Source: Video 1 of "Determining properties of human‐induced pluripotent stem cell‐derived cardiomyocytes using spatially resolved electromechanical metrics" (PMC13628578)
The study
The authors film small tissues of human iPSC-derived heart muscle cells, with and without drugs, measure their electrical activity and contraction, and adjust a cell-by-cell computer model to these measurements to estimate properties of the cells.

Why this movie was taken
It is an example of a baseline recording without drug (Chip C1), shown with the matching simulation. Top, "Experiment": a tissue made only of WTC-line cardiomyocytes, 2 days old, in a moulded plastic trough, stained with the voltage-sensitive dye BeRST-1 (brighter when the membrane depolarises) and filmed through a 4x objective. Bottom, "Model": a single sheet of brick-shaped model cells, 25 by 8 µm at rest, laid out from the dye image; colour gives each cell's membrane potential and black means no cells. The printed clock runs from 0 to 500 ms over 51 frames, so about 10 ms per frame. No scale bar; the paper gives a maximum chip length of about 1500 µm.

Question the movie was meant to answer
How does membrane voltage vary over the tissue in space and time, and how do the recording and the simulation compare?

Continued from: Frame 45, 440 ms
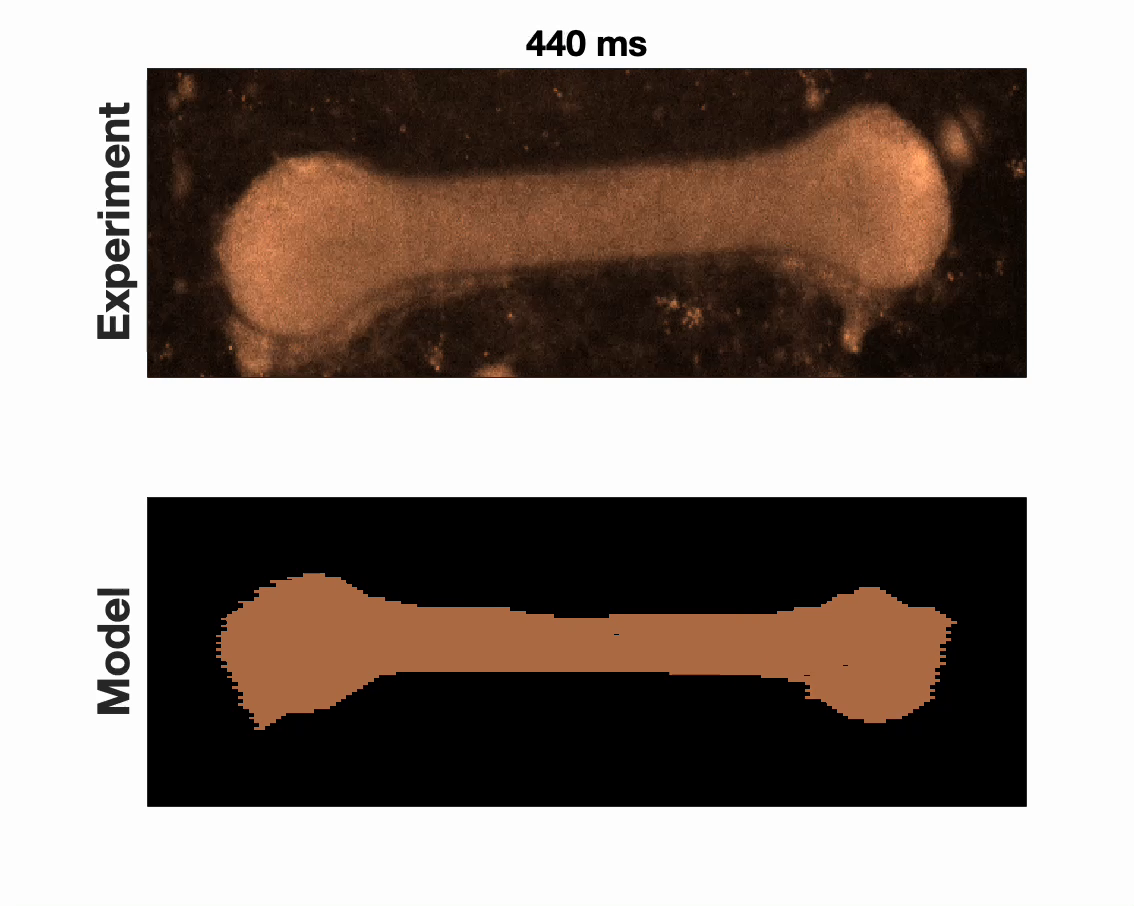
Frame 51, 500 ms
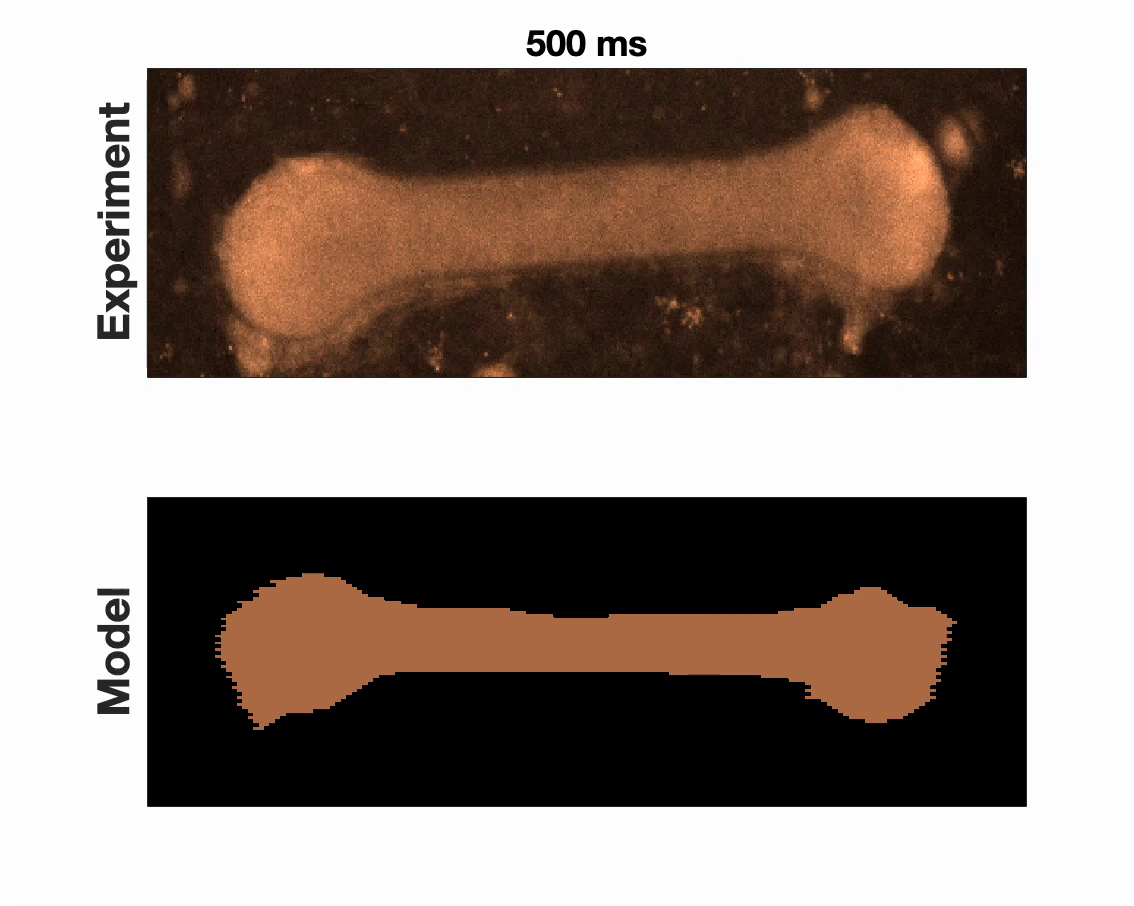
The simulated tissue is back at rest. Its cells hold one uniform potential for the last 60 ms with no new upstroke, so inward and outward currents probably balance again, and the modelled beat interval exceeds 440 ms. This potential is very slightly below the starting level, perhaps because some K⁺ conductance has not yet shut off. The model's ends have moved out to within about 1 µm of their start and the thin breaks between cells have closed, consistent with the last relaxation as Ca²⁺ is cleared.

The living tissue is electrically at rest too, since the brightening at 500 ms includes its surroundings and leaves no difference between the two ends. The far knob and its neighbouring cluster have moved inward again, and both knobs now lie within about 2 µm of their positions at 0 ms. The tissue has therefore completed one whole beat, electrical and mechanical, with each event passing from the starting knob to the far knob.

Overall, the recording and the model share the site of firing, the direction and nearly the speed of the wave. They differ most in recovery, which is later and more abrupt in living muscle, and in how the knobs move.

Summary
In this heart-muscle strip, an action potential passes from cell to cell, followed by contraction. Inward Na⁺ and Ca²⁺ currents would depolarise each cell and trigger shortening, and K⁺ currents would restore rest; the movie shows voltage, not these currents.

Model and living tissue both start at the outer end of the larger knob at 60 ms. The fronts travel together, pass mid-tissue near 110 ms and reach the far end by about 170 ms, at roughly 1.4 cm/s in the shaft. The living upstroke raises BeRST-1 by about 15%, partly hidden by whole-image flicker.

Recovery follows firing order in both. The model's starting knob is half recovered near 240 ms and its far knob by about 340 ms; in the living tissue these times are about 295 and 370 ms. All is level by about 400 ms in the tissue and 430 ms in the model.

Each living knob moves outward 10–20 ms after firing, by about 13 µm at the starting knob and 5 µm at the far one, while the ends of the shaft draw together. Relaxation begins near 340 ms and 420 ms respectively and is nearly complete at 500 ms.

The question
The movie answers this well once each region is compared with the rest of the tissue. Voltage varies mainly through activation delay: neighbouring places go through similar action potentials at successive times. Site of origin, direction and activation time agree within about a frame over most of the strip. The shared start may be by design, if the stimulus was placed to match the recording.

Recovery agrees less well. The living tissue holds a flat plateau, then falls abruptly, giving a half-duration of about 195–230 ms; the model slopes down and takes about 180 ms. At 340 ms the living far knob is still fully bright while the model's has lost about half its potential. BeRST-1 is uncalibrated and flickers, so absolute plateau levels cannot be compared.

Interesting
The living knobs bulge outward during contraction, while the model's ends draw in by about 7 µm. I am confident of the direction and its timing. In similar dumbbell tissues the knobs adhere to the base and the shaft is free (PMC10932571), so contracting knobs may flatten and spread; side-view imaging would test this. In the drug-free companion movie of Chip C2, the necks likewise draw together while one outer knob margin shifts outward.

In the far knob the living front stays straight but slows to about 1.1 cm/s, whereas the model's bows without slowing on its axis. Greater load in the wider tissue and stronger sideways coupling than in the model could explain this. Confidence is moderate; faster imaging and simulations with more sideways coupling would help.

Conduction is slow even for stem-cell-derived heart cells, for which about 4–5 cm/s is reported or used (PMC9031673, PMC13628577). Weak coupling or low Na⁺ current could be responsible; separate gap-junction and Na⁺-channel block would distinguish them.

